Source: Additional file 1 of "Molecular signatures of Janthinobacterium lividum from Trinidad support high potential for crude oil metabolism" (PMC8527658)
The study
The authors work with environmental strains isolated from crude oil-contaminated soil in Trinidad, where they were recovered together with yeasts. They identify the strains by 16S rRNA sequence, compare their VioA (violacein pigment) and EstA/B (secreted lipase) genes with those of other bacteria, and examine the cells by microscope.

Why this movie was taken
It is part of the basic description of the strains. Log-phase cultures, maintained on R2A medium, were observed by brightfield microscopy for cell shape, size and motility. The methods mention Gram staining, but whether the cells filmed here were stained is not stated. There is no fluorescent marker; contrast is plain transmitted light. It is a single panel showing a round microscope field, and the last frame is a closer view than the first. The strain shown, magnification, frame interval and duration are not given, and there is no scale bar or clock. The larger dark or blurred objects are not identified.

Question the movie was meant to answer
Do the bacterial cells in this culture show motility, and if so, of what kind?

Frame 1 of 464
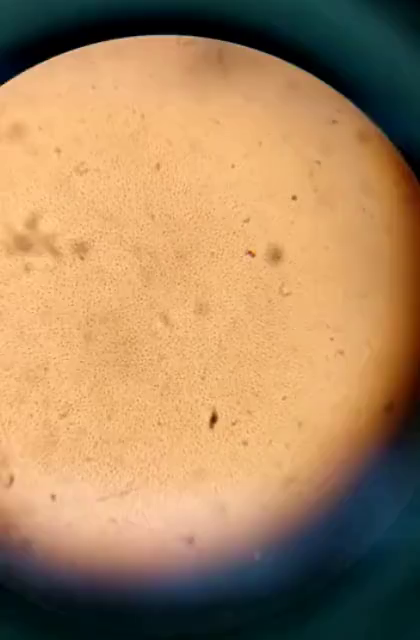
The system is a dense log-phase population of Janthinobacterium lividum, a Gram-negative soil and water bacterium whose rod-shaped cells are about a micrometre or two long. In other work these rods swim with flagella: ion flow across the inner membrane turns a rotary motor, the helical filament pushes the cell, and chemoreceptors bias its turns toward nutrients. The same species can also settle into biofilms, where violacein production is often high, so a culture may mix swimmers with attached cells.

The movie asks whether these cells propel themselves. Swimmers should travel several body lengths on independent paths and change direction; Brownian motion would only make cells jiggle in place, and fluid flow would carry neighbours along together.

At this moment the population is crowded and spread fairly evenly, seen as countless tiny dark specks that thin out toward the edge of the field, where poorer focus could hide cells. The specks are probably individual bacteria or pairs, made visible only by their slight refraction or absorption of light, and their rod shape is not resolved. The few much larger dark bodies could be cell clumps, yeast or debris. A single frame cannot show movement, so motility remains open.

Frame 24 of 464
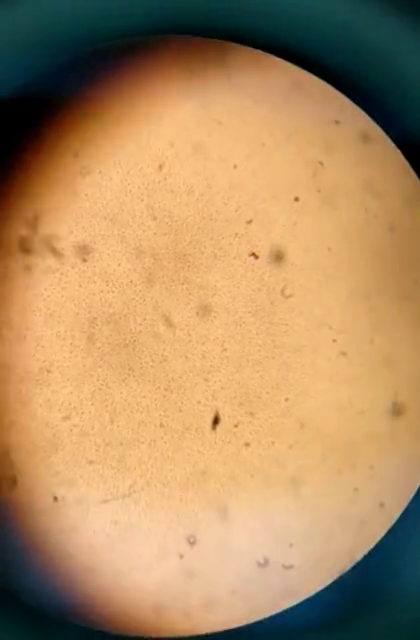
The bacterial population shows no collective change over this interval: the cells remain a dense, even crowd, with no swarm front, clearing or new clustering. That alone does not rule out swimming, because cells running and turning in random directions exchange places without altering overall density. Many of the darker specks can be followed, however, and over about twenty frames each wanders independently, typically ending less than half a speck width from where it began once the shared shift of the view is allowed for. Even the farthest travels only about two widths. Such small, uncoordinated wandering is what Brownian jiggling of suspended cells would give, and none of the followed cells makes a flagellar run.

The larger bodies keep their spacing and orientation and share only one slight shift, so none is moving under its own power. They give no sign of fluid flow either, but this is a weak test, since they may be stuck to the glass or lie in the optics. The lit area slides sideways through a viewing change, hiding cells on one side. On the newly lit side the specks stay sparse, so shading alone does not explain the thinning noted earlier; cell density or focus probably contributes.

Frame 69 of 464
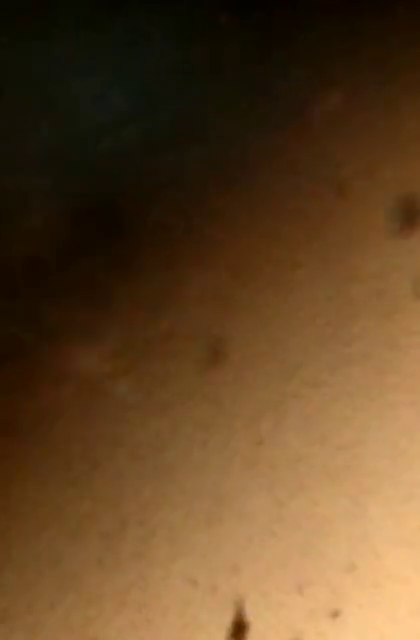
The bacterial population shows no clear biological change, and motility is still unanswered. The cells stay densely and evenly spread until the view closes in. Where the shadow at the edge advances they fade, and when it retreats they reappear at similar density, so they were hidden rather than swimming away or dispersing.

The dark spindle-shaped body and its blurred neighbours then spread apart in proportion, as expected from enlargement of roughly two- to threefold, so none of them has moved independently. Their fixed arrangement fits debris or clumps stuck to the glass, or dirt in the optics.

The bacteria are now almost invisible because the closer view is dim and poorly focused; this is not evidence of lysis or settling. The enlargement could eventually help separate flagellar swimming, which carries a cell several body lengths, from Brownian jiggling, but only once individual rods come into focus.

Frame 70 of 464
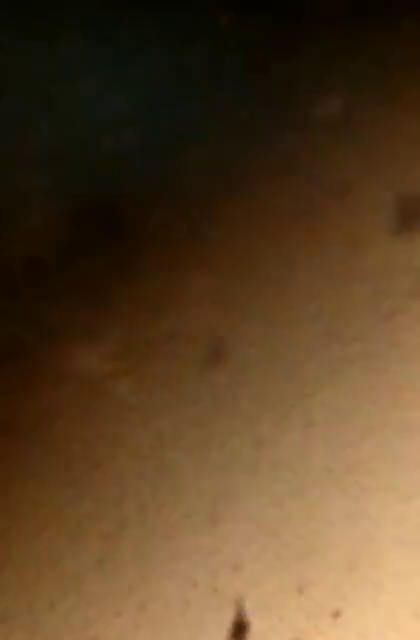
The bacteria show no resolvable movement across this single-frame step, so motility stays open. Faint specks come through slightly more clearly around the spindle-shaped body, but the fine mottling elsewhere is redrawn without any speck that can be traced to a new position. This is more likely a change in image sharpness or video compression than cells arriving or swimming away.

The spindle-shaped body, the small dark specks beside it and the blurred bodies farther off all hold their places, which gives no sign of drift but, as before, is a weak test for flow if they are stuck down.

Stillness over so short a step would not argue against flagella. If the movie was recorded at ordinary video rate, which is not stated, a bacterium swimming at the tens of micrometres per second typical of other flagellated species would advance only about one body length between frames, about the size of a jump that this blur could hide.

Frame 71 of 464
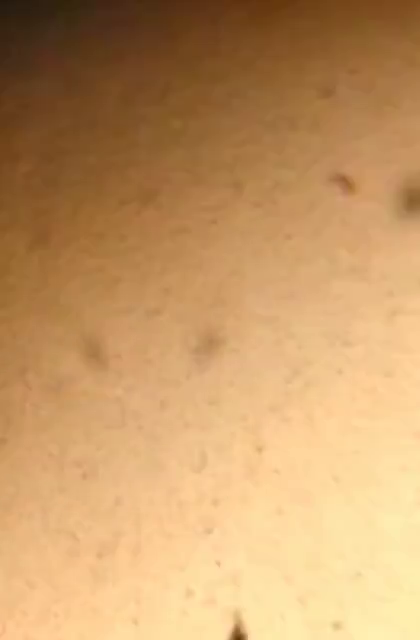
The bacteria become visible again across the closer view, because the light on them rises abruptly rather than because cells arrive: specks, a small curved body and a second blurred body emerge together in formerly dark areas within one frame, which is too widespread and simultaneous for swimming. This supports the earlier reading that dim light and poor focus had hidden the cells.

Some specks are now compact and dark while others stay faint, probably because cells lie at different depths in the liquid film; rod shape is still unresolved. The curved body is several specks long, so it is more likely a clump or debris than a single *Janthinobacterium* cell.

The spindle-shaped body and the blurred body at the far side move slightly apart, which fits further enlargement, not travel. Few specks can be matched with the previous frame, so swimming, Brownian motion and flow remain unseparated, but the cells are now visible enough that tracking may become possible.

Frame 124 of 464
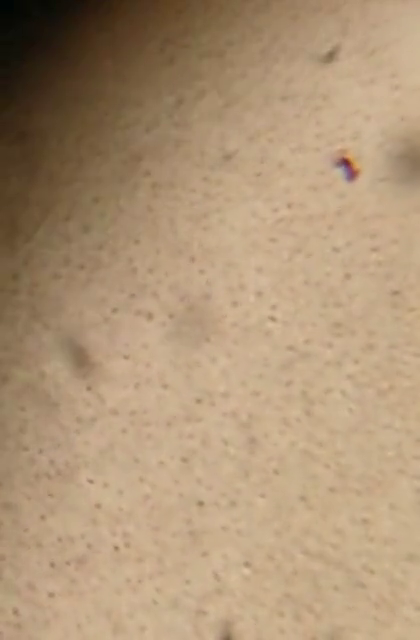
The bacteria now resolve as a dense population of separate cells, evenly dispersed with no obvious aggregation, as expected of free-living cells in suspension rather than a biofilm. They sharpen together across the field while the central blurred body grows more diffuse, so refocusing, not growth or arrival, explains their appearance.

Once focus is good, many of the darker cells can be followed for around thirty frames, and they jiggle rather than run. Each takes steps of about a fifth of its own width per frame in ever-changing directions and typically ends only about one cell width from its start, at most about three. The squared displacement grows in proportion to elapsed time, which is the signature of Brownian diffusion: cells stuck to the glass would stop gaining distance, and flagellar swimmers would gain it far faster and in straight stretches. No straight, fast run is found among the clearer cells, although faint or out-of-focus swimmers could be missed. The cells are therefore probably suspended and moved by thermal collisions, with no strong shared drift.

Cells toward one side look like short parallel streaks, more likely off-axis blur than aligned rods or flow. The late fading at the opposite edge is returning shadow, not cell loss.

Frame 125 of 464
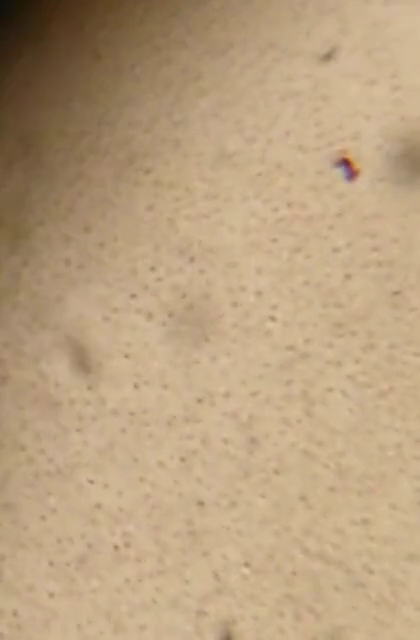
Most of the bacteria hold their positions over this single-frame step, as jiggling cells should: in the steadily lit part of the field, about four in five of the darker cells can be matched one to one with the previous frame, each displaced by only about a quarter of its width and in its own direction. They show no common drift, so bulk flow is not carrying these cells along appreciably at this moment. The size of the step fits the Brownian wandering seen over the preceding frames. A single step would not by itself exclude flagellar swimming.

Most of the changes in the speck pattern lie where the edge shadow retreats. There faint cells appear, vanish or sharpen without traceable paths, more likely from altered light and image redrawing than from travel.

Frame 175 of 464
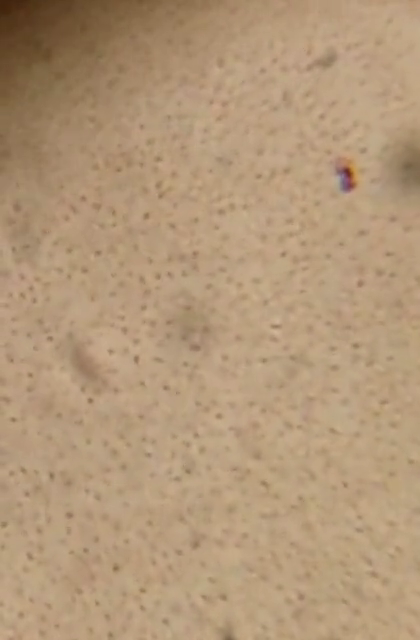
The bacteria keep jiggling as separate, suspended cells under even light. Many can be followed through thirty or so frames away from any shadow: each wanders on its own irregular path, typically ending about one cell width from its start and at most about two and a half. Squared displacement again grows in proportion to time, so the gradual rearrangement of the speck pattern is mostly Brownian wandering, with cells also passing in and out of focus. If recording was at ordinary video rate, a fast flagellar swimmer should cover several body lengths in only eight frames, and no clear cell does so on a straight path. There is no common drift to suggest strong flow.

The compact, curved body beside the round blurred one turns steadily toward upright, by roughly twenty degrees, and stays sharp as it turns. It is probably a loose particle turning passively in the same liquid. Flagellar swimming is not seen, though a faint or rare swimmer could escape notice.

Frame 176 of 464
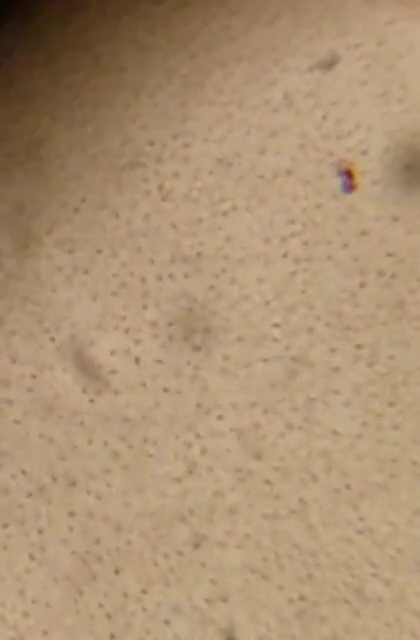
The bacteria again show no resolvable swimming over this single-frame step. In the evenly lit part of the field, most of the darker cells keep the same neighbours, each displaced by only about a quarter of its width, and keep their spacing from the comma-shaped body and from the compact body that has been turning. Cells and bodies share one very small shift, so the view probably moved slightly, rather than fluid carrying the bacteria past fixed objects.

The largest change is loss of visible cells where the edge shadow advances. Several cells there fade in place, and some near its border disappear without a traceable path, while others stay recognisable among their old neighbours. Reduced contrast and image redrawing therefore explain this better than cells swimming away, although a cell leaving focus could look the same.

The small, scattered displacements suit Brownian jiggling, but one step is too short by itself to exclude flagellar swimming.

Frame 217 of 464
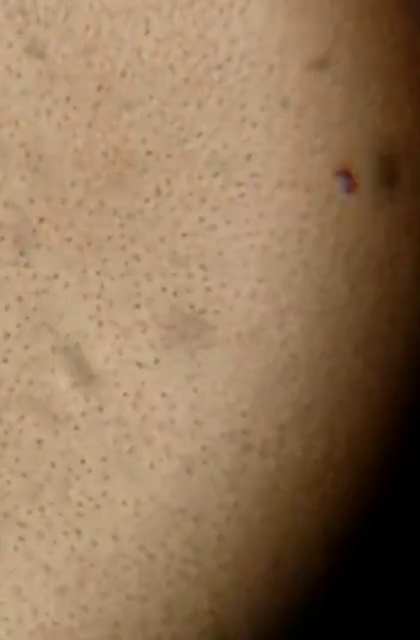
The bacteria behave as one population of jiggling cells, with no sign of swimmers among those that can be followed. Through about 27 frames in the steadily lit region, more than a hundred of the darker cells can be traced; typically each ends about one cell width from its start, and squared displacement rises in proportion to time. At ordinary video rate, which is unconfirmed, that is roughly a second, long enough for a fast flagellar swimmer to cross many body lengths. The small group of dark cells that nearly keeps its mutual spacing is thus typical, not a special attached set: even the least mobile followed cells wander by about half a width. Most of the shared displacement is also shown by the blurred bodies, so it belongs to the view; strong flow is unlikely.

Cells reappear where the first shadow retreats and fade where another advances at the end, so neither change is arrival or escape. The apparent approach of the blurred and compact bodies accompanies this shadow and is probably optical, not travel.

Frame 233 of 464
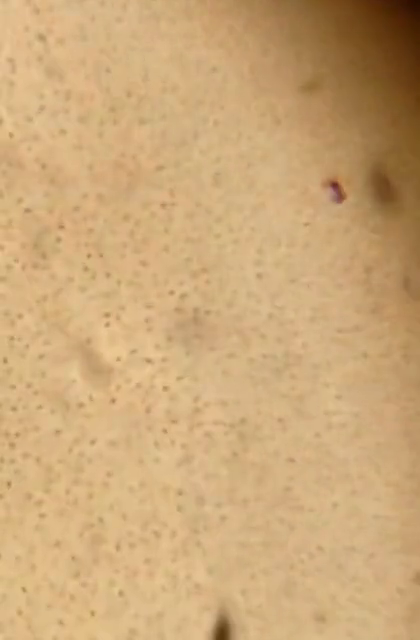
The bacteria reveal no new motility here; what changes is how well they can be seen. Cells across the newly shaded side fade as the edge shadow advances, then reappear faintly and still dispersed over a wide area when it withdraws, too broadly and too quickly for swimmers to have recolonised it. They remain poorly contrasted there, while cells on the opposite side are darker, so focus probably still varies across the field.

Several short parallel streaks among the cells could be mistaken for swimming tracks, but two keep nearly the same place for about five frames without their ends advancing, so blur or compression is likelier than flagellar runs.

The larger bodies draw roughly together toward the centre as a dark pointed body enters at the margin, which fits a slightly wider view rather than travel or flow. Allowing for that change of scale, about a hundred of the darker cells can still be followed over the last eight frames, and they keep jiggling in place: most end less than half a cell width from where they began, and none makes a run.

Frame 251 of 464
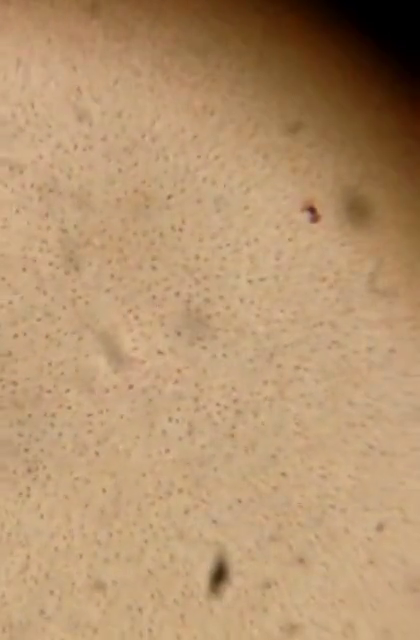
The bacteria remain a dense population of mostly separate cells, with no directed swimming that can be followed. Cells now show as distinct specks closer to the compact body, where they were previously faint. They emerge together soon after the view starts to change and stay dispersed, so better focus explains this better than swimmers moving in. This supports the earlier suspicion that cells there were poorly seen rather than absent.

Nearly all the larger bodies draw toward the centre, quickly at first and then gradually, and the cells look smaller and closer together. The view is therefore widening; the population is neither aggregating nor being swept inward. Once this shared contraction is allowed for, nearly two hundred cells can be followed through most of the later part of the interval. They wander independently by less than a cell width or so, with squared displacement growing in proportion to time, so Brownian jiggling continues unchanged.

The compact body now looks two-lobed and several specks wide. It could be a budding yeast, since yeasts were recovered with these strains, but a clump or debris is equally possible.

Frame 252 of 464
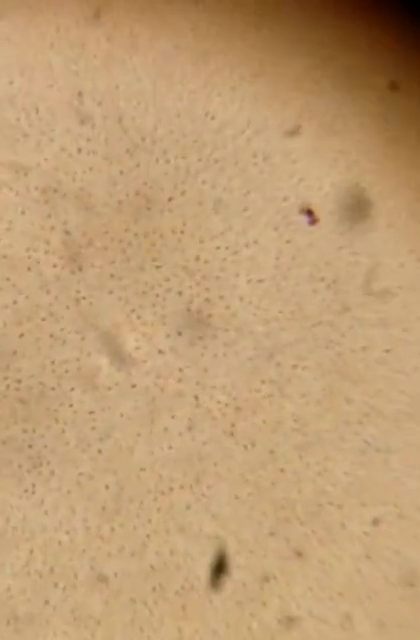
Many of the bacteria hold their places among their neighbours over this single-frame step, with no visible swimming. A loose row of cells beside the two-lobed body keeps its order and almost its spacing, and moves only slightly along with that body, so fluid is not carrying these cells past it appreciably. The larger bodies again draw slightly inward, which fits a view still widening rather than cells gathering.

Toward the retreating edge shadow, faint cells become visible and a dark body emerges fully formed. They were probably hidden by poor light, because they appear together without traceable paths. The still cells could be attached, paused or only jiggling, but one frame is too short to exclude flagellar swimming, and video compression can carry an unchanged patch forward. The two-lobed body keeps its shape, which does not decide between yeast, clump and debris.

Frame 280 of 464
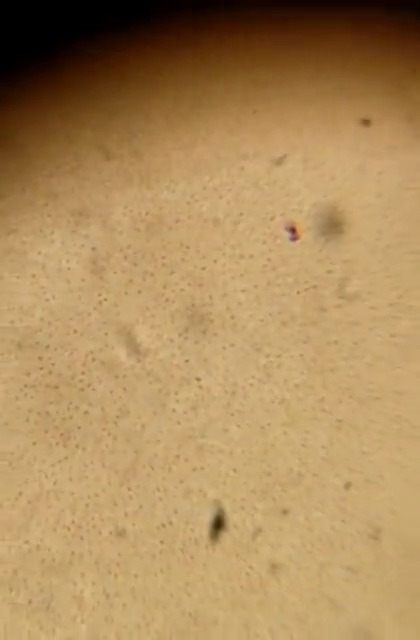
The bacteria stay dispersed and go on jiggling; no directed swimming can be traced. With the shared contraction of the view allowed for, well over two hundred cells can be followed through most of the interval, and each typically ends within a cell width of its starting place. Squared displacement again grows in proportion to time, as in Brownian motion, so these are suspended cells rather than cells held on the glass.

Short streaks among the cells now help rule out one apparent sign of motility. They fan outward from the better-focused region, near-vertical along its upper margin and more sideways along its flank. Cells swimming independently would not share this pattern, nor would a single current produce it, so the streaks support the earlier reading of off-axis blur.

The larger bodies keep their arrangement while contracting by about a sixth, so the view is still widening and the cells are not gathering. Cells fade where the shadow sweeps in, most rapidly late in the interval, without crowding along its border; hiding explains this better than escape. The two-lobed body turns slightly more upright while still well lit, so it is probably a loose particle turning passively.

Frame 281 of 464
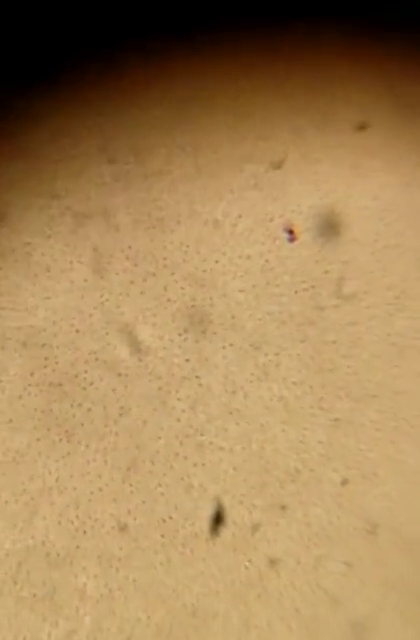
Many bacteria hold their places over this single-frame step, and none shows a swimming run. Below the advancing edge shadow, several dark cells can be matched one by one, and they keep the same neighbours. They shift by no more than about a cell width, most at the outer side and less toward the centre. The larger bodies also draw slightly inward, so the view is still widening; these cells show no obvious movement of their own, and no current is carrying them along appreciably.

Nearer the shadow, cells fade without displaced counterparts or crowding along its border, so they are probably hidden rather than escaping. A few sideways streaks now show at the outer margin on this side too, which suits the earlier reading of outward-fanning blur better than aligned swimming.

The matched cells could be attached, paused or jiggling. One frame is too brief to exclude flagellar swimming, and compression may carry unchanged patches forward.

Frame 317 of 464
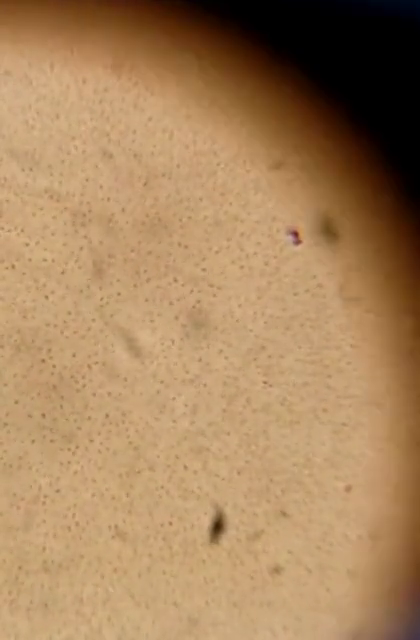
The bacteria remain dispersed as mostly separate cells and keep jiggling, with no directed swimming. Where the first shadow withdraws, many cells come into view together at much the same density as their neighbours, so they had been hidden rather than swimming in. The larger bodies now nearly hold their spacing, showing that the widening has stopped. In steadily lit areas hundreds of cells can be followed for a dozen or more frames: each typically ends about half to two thirds of a cell width away, in its own direction, and the farthest only about two widths. Squared displacement grows roughly in proportion to time, which fits Brownian wandering and not flagellar runs. No build-up or shared displacement suggests strong flow.

The newly revealed cells along the upper margin look like near-vertical dashes, while those along the flank stay smeared sideways, which again fits off-axis blur rather than aligned swimming.

Late on, shadow sweeps in from the other side and the round blurred body beside the two-lobed one narrows as its edge arrives. That is probably clipped light on an out-of-focus object, not a living body contracting; the cells fading there are likewise hidden, not escaping.

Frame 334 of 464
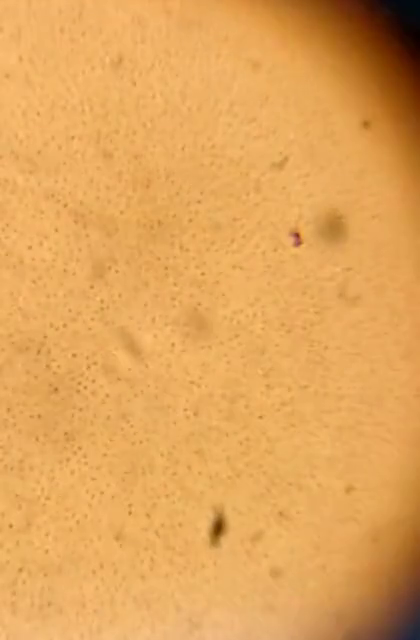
The bacteria remain dispersed and keep jiggling, and no cell makes a swimming run. The edge shadow advances, lingers, then withdraws quickly, and cells fade and return with it, without crowding along its border. They were hidden rather than escaping. The larger bodies hold their spacing throughout, so neither magnification nor strong drift complicates this stretch. In the part that stays lit, many cells can be followed across the shadow's passage and typically end well within a cell width of where they started, the same slow Brownian wandering as before.

The blurred body beside the two-lobed one narrows further, then regains its full round outline as the light returns, which supports clipped light rather than a contracting organism. The two-lobed body looks hooked while shaded and compact again afterwards, but it stays upright in full light, so its earlier turning was real and probably passive.

In the re-lit margin, cells stay faint or smeared sideways even under strong light, so poor focus toward the edge, perhaps with fewer cells, limits what can be seen there.

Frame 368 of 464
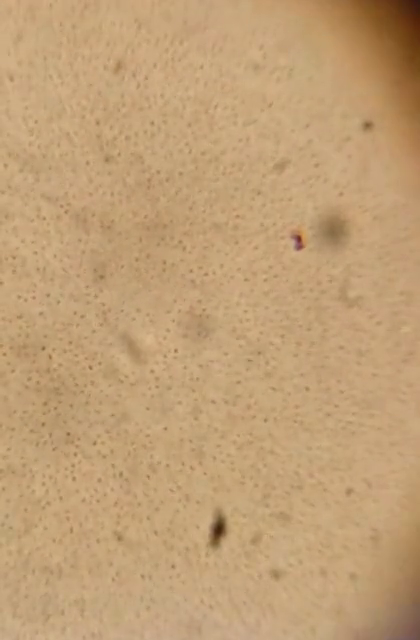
The bacteria remain dispersed single cells that jiggle in suspension. With light, magnification and position now stable, more than two hundred of the darker cells can be followed almost throughout; each typically ends about one cell width from its start, the farthest about three, and squared displacement climbs steadily with time. Fixed-looking bodies nearby shift relative to one another several times less, so the wandering belongs to the cells and not to the camera. A dark, slightly elongated speck just beyond the faint slanted body above the two-lobed one seems to keep its place, but it too wanders by up to about a cell width, like its neighbours, so it need not be attached. No directed run can be traced.

More cells appear as compact specks around the two-lobed body and toward the flank, gradually and in place. They were probably poorly resolved, which weakens my earlier suggestion of fewer cells there. The overall tint shifts across the whole field within seconds at most video rates, so it reflects light or camera adjustment, not violacein production.

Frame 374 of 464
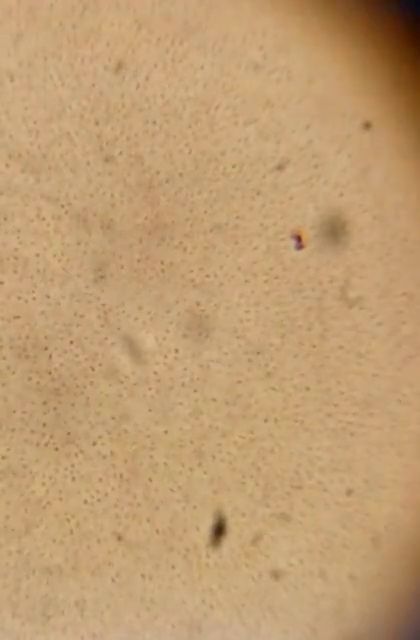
Most of the bacteria hold their places through this short interval, and none shows a swimming run. The elongated speck noted before, beyond the faint slanted body, and another just above the round blurred body shift very little relative to fixed bodies for at least five frames, as weakly jiggling cells should over so short a time. The larger bodies also stay put, so there is no sign of strong drift.

At the last frame the fine speck pattern is redrawn slightly across the field, together with a tint change; the elongated speck becomes less distinct and the slanted body slightly sharper. This is a routine video refresh, and about nine in ten of the darker cells can still be matched across it, each displaced by only about a fifth of its width. The refresh makes the jiggling look stepwise, but it cannot account for displacements that go on growing over tens of frames, so the earlier inference of suspended, Brownian cells stands.

The edge shadow advances and then partly withdraws without cells crowding along it. Flagellar swimming is still not seen.

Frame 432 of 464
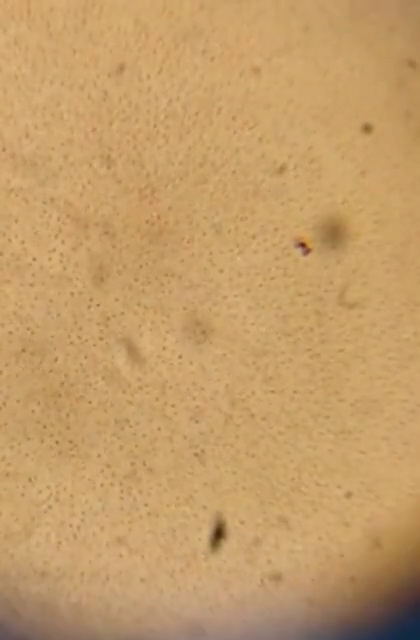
The bacteria remain dispersed and keep jiggling, while the two-lobed body creeps and turns. It shifts gradually toward and slightly below the round blurred body, by about half its own width or a little more, and tilts from upright to slanted by roughly thirty degrees. The other larger bodies keep their mutual spacing.

The change builds steadily in one direction through shifting light, so it is real. The body is probably a loose particle carried by weak drift and rolling. Yeasts lack flagella, so even a budding yeast would move only passively. The surrounding bacteria support this: superimposed on their individual Brownian wandering is a small shared shift past the blurred bodies in the same general direction, about half as large as that of the two-lobed body and less than a cell width. The liquid, or the whole specimen beneath out-of-plane dirt, is therefore creeping slightly, although creep of the specimen alone would not explain the tilt.

Cells followed through thirty or more frames typically end about one cell width away and show no straight, fast run. As shadows cross different margins, cells fade and return without crowding, and the fanned streaks persist as before.

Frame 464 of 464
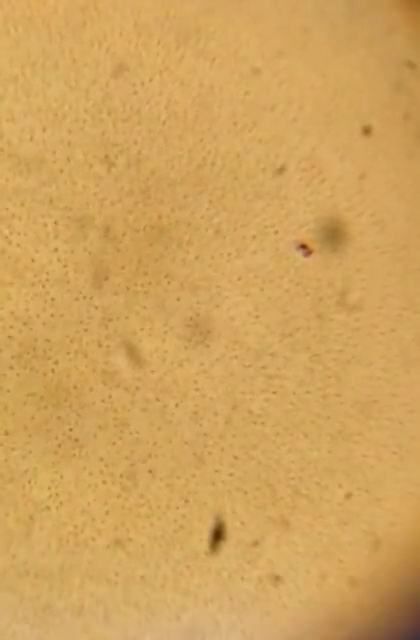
The bacteria remain a dense, dispersed population, and the movie ends with the cells still jiggling and no swimming run. In the well-lit field nearly two hundred of the darker cells can be followed almost to the end; each typically finishes about one cell width from where it was, the farthest less than three, and squared displacement grows roughly in proportion to time. The speck pattern therefore rearranges mainly by Brownian wandering and by cells changing depth.

The two-lobed body creeps slightly further in the same general direction, then nearly stops, and the weak shared shift of the cells past the blurred bodies also fades. Both changes fit a passive particle in a liquid whose slight drift is dying away.

Overall, the cells that can be followed behave like passive, suspended particles. That argues against vigorous flagellar swimming by the clearer cells while being filmed, and against attachment of most of them, but faint, out-of-focus or rare swimmers cannot be excluded. Sharper rods and a known frame interval, with killed cells as a Brownian control, would decide it.

